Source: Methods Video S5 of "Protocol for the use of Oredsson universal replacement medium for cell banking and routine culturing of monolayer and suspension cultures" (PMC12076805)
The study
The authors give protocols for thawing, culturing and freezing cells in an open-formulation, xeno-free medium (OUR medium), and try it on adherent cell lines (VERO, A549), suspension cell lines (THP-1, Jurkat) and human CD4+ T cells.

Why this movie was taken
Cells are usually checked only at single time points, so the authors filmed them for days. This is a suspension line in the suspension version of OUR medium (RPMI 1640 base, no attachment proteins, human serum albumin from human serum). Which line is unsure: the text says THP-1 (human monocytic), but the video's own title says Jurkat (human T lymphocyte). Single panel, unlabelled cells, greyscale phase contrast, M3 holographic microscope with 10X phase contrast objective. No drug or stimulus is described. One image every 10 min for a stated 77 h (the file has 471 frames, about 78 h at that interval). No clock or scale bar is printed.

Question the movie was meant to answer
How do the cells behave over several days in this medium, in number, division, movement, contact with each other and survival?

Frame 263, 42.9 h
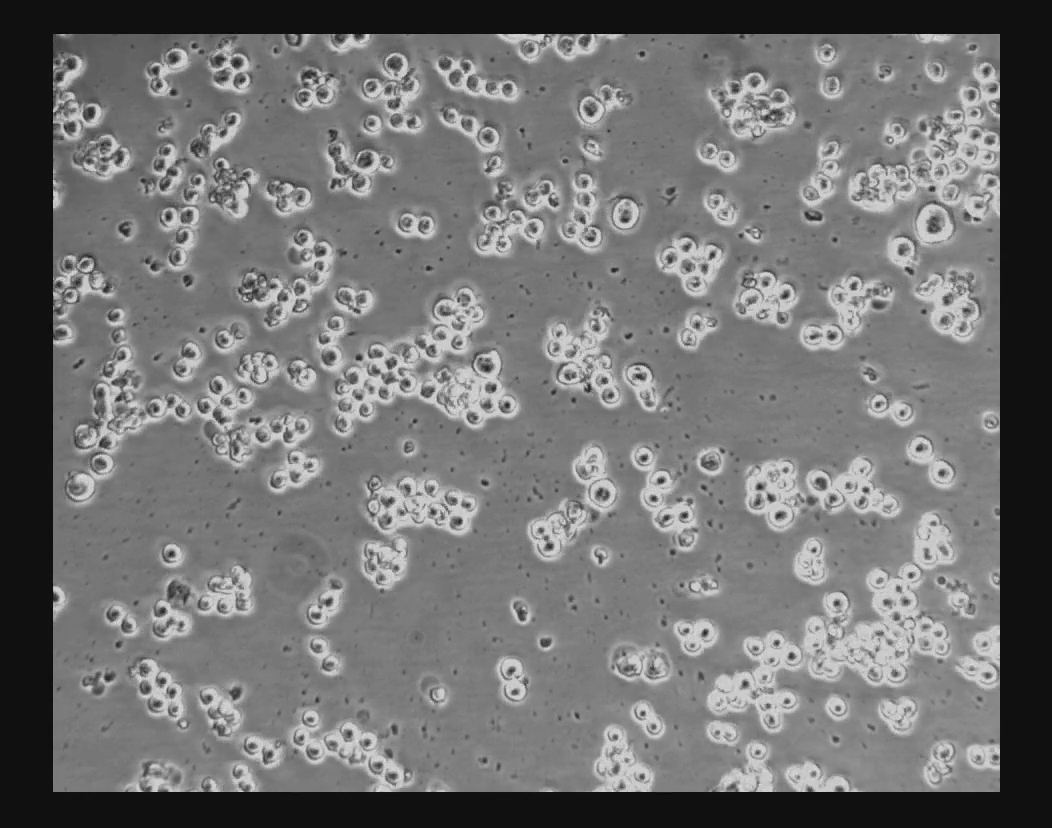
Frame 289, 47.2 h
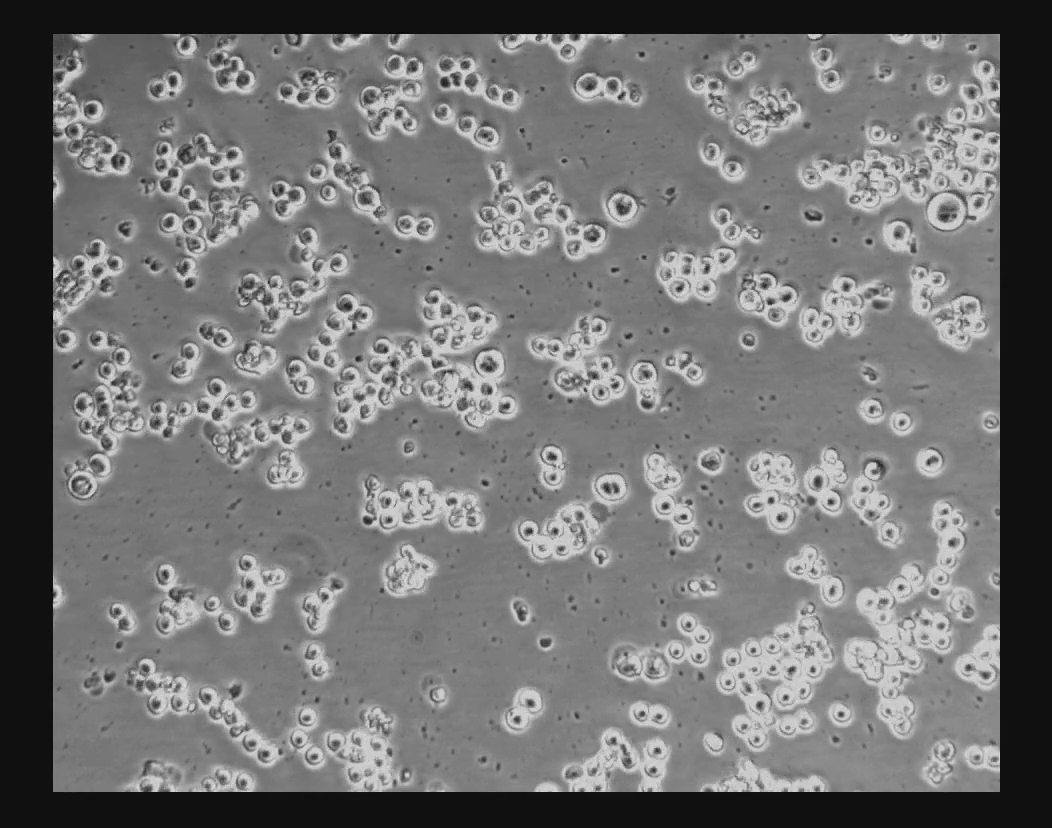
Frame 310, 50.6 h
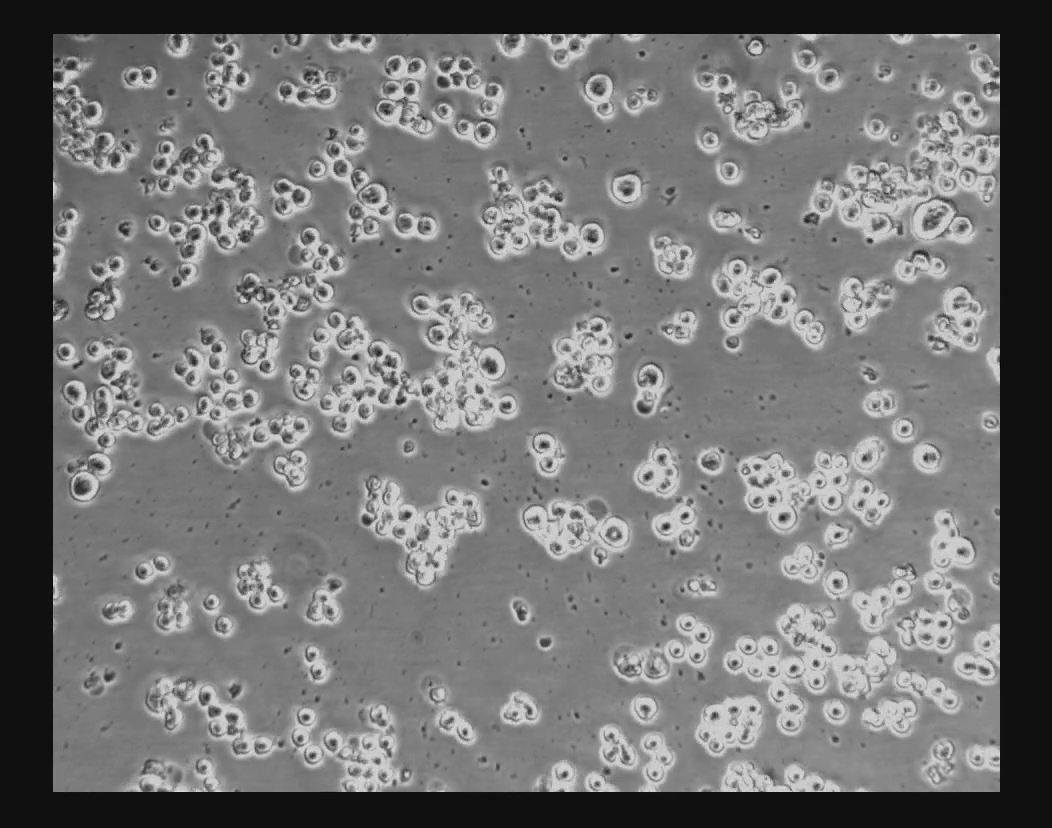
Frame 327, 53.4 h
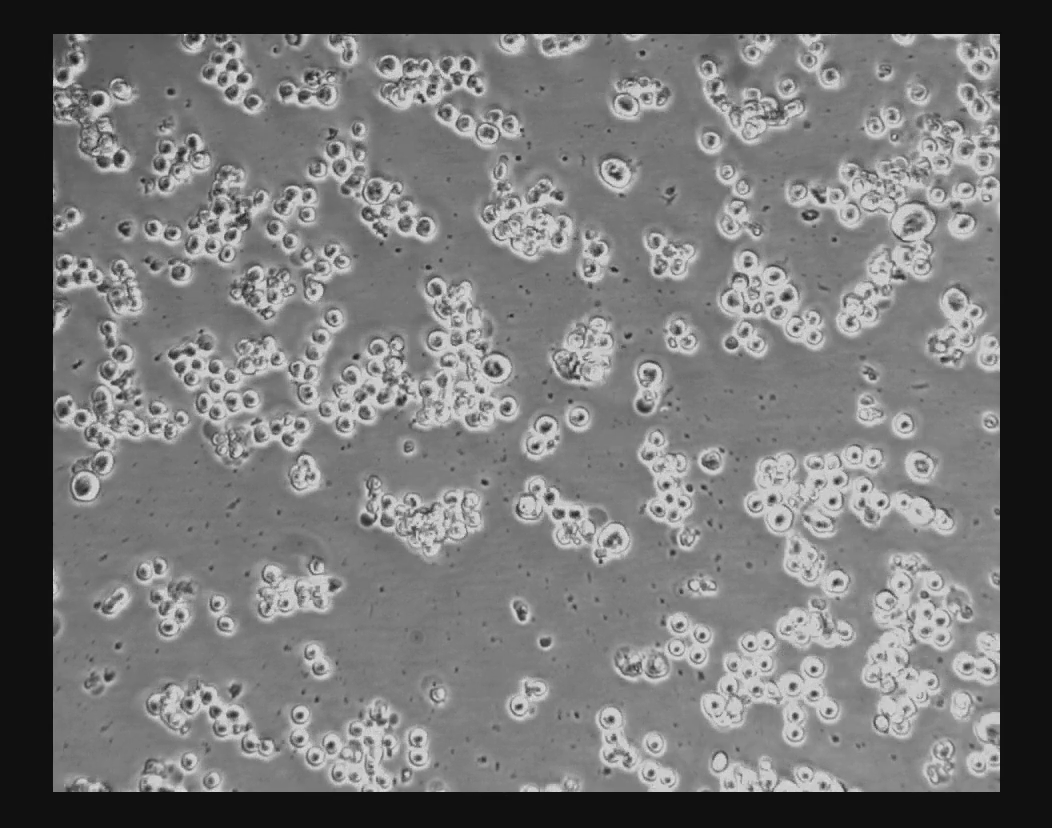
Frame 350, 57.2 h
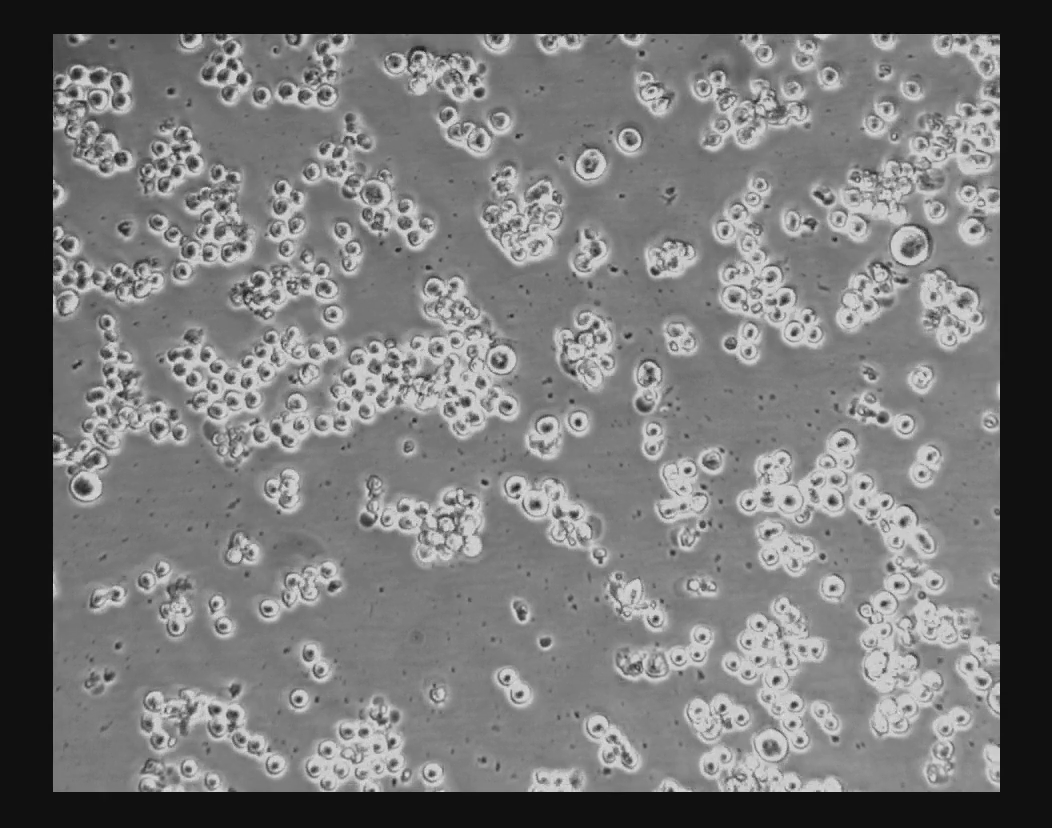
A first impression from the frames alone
Both newborn daughters break up about two hours after birth. Seen: one cell becomes two small daughters by 50.6 h; from about 52.3 h they fragment into dark beads and lobes, while the sister of their mother remains round next to them. Known: mitotic errors can be followed by apoptosis. Inference: closely timed failure of both daughters suggests damage inherited from the mother or arising in that division, not a local medium insult.

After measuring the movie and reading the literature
One newborn cell bursts; its shrunken twin fades
In one family of an untreated suspension culture, a cell split in two, one daughter shrank and turned pale within about ten minutes, and the other looked normal for about an hour before breaking into dark beads, while the mother's probable sister beside them divided normally hours later.

What cannot be tested comes first. This movie is unlabelled, so apoptosis, chromosome error and inherited damage are all untested, and there are too few clean deaths to test whether sisters die together. What follows is one lineage.

The event is real but differs from the first description. A cell enters mitosis at frames 307-309 and at frame 310 is two abutting halves, each with a dark centre. Ten minutes later the upper half is a small, pale, dark-rimmed body that never again looks normal and lingers for more than ten hours. The lower half rounds up, looks normal for about an hour, deforms at frame 319 and at frame 320 is a pale core with dark beads; the dark-pixel count goes from 7 to 98 in one frame. Only one of two daughters fragments. Unequal size is visible, but the measurement is inconsistent: 476 against 228 pixels at frame 315, yet 450 against 442 at frame 313, probably with debris included.

The neighbour argument holds, with a count of one. The mother's probable sister, 32 pixels away, divides normally at frames 371-373 and its daughters are intact near the end. By eye, none of about 13 clear control divisions showed a fragmenting daughter in the three to five hours displayed, although this survey is incomplete and two pairs left the window.

Other results weaken the idea of shared fate. A pair born at frames 371-372 lost one daughter to fragmentation about two hours after birth while the other stayed intact to frame 444. A probable sister pair born at frames 334-335 fragmented at frames 456 and 459, about twenty hours old and 30 minutes apart, but it was followed through a cluster and the cells touched, so contact could explain it. These families were found because they contained deaths, so they give no rate. In the other suspension movie no clear repeat was seen among the half of candidates viewed, with one ambiguous pair.

My reading is that the division was faulty or the mother already committed, about 0.6 likely; a shed lobe plus one death, or chance, remain open. The source paper gives growth curves and a one-line video description, with no death or lineage analysis. The nearest paper opened, on HeLa lineages, already shows that most deaths follow mitosis and cluster by lineage; sister death times correlate in drug-treated colon cancer and leukaemia cells. What is left as new is one more example.

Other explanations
1. The small body is a shed lobe or cytoplast and only one true daughter died. About 0.2. For: no dark centre after f311. Against: two dark-centred halves at f310. Needs a DNA marker; not testable here.
2. Two unrelated deaths that fell together. About 0.12. For: in pair f371-372 only one daughter died. Against: 0 of about 13 control divisions lost a daughter by fragmentation in the time shown.
3. Local medium or contact effect. About 0.08. Against: one healthy neighbour. A single neighbour cannot exclude it.
4. Beads from another cell: excluded at f300-331, no other cell arrives.
5. Splice or tracking artefact: excluded.

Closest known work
NEAREST, opened in passages: PMC4802345, HeLa single-cell lineages. Most death followed mitosis or mitotic-like rounding; 39% of deaths followed multipolar division or cell fusion; 84.7% of progeny of multipolar divisions died; deaths clustered in the same groups of cells. Same: post-mitotic loss grouped by lineage. Differs: adherent HeLa; here one apparently bipolar division in a suspension line. Left as new: only this single example.
PMC6299096, opened in passages: HCT116 sister apoptosis times correlate (rho about 0.64, 93 pairs) under cisplatin. Differs: drug treated, adherent.
PMC6303304, opened in passages: non-adherent leukaemia cells; sister times-to-death correlated with vincristine, sister cycle lengths r = 0.85. Closest cell type; differs: drug treated.
PMC3880260, opened in passages: B-lymphocyte trees, 'heritable qualities' of division and death, failed divisions.
PMC2880079, not opened (search opening only): heritable factors in lymphocyte family fates.

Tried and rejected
Three nearby sites were examined first and rejected. A strict division detector missed the target; a relaxed one found it among 210 candidates, mostly merges, of which 70 were viewed, so control counts are by eye and incomplete. A bead detector ranked the target 8th among mostly moving cells, so no death rate is claimed. Other bead-like deaths (for example f300-309 near x 905, y 585, a check, and f362 onward at the edge of) were not traced to birth. Threshold areas merged cells and were not used. Watershed gave near-equal target daughters at f313, against my reading. The in-place dark-pixel score failed to isolate the known f371 pair death because other cells entered the window (it rose only from 47 to about 90), so its flat result in controls is supporting evidence only. One run gave no output and was redone.

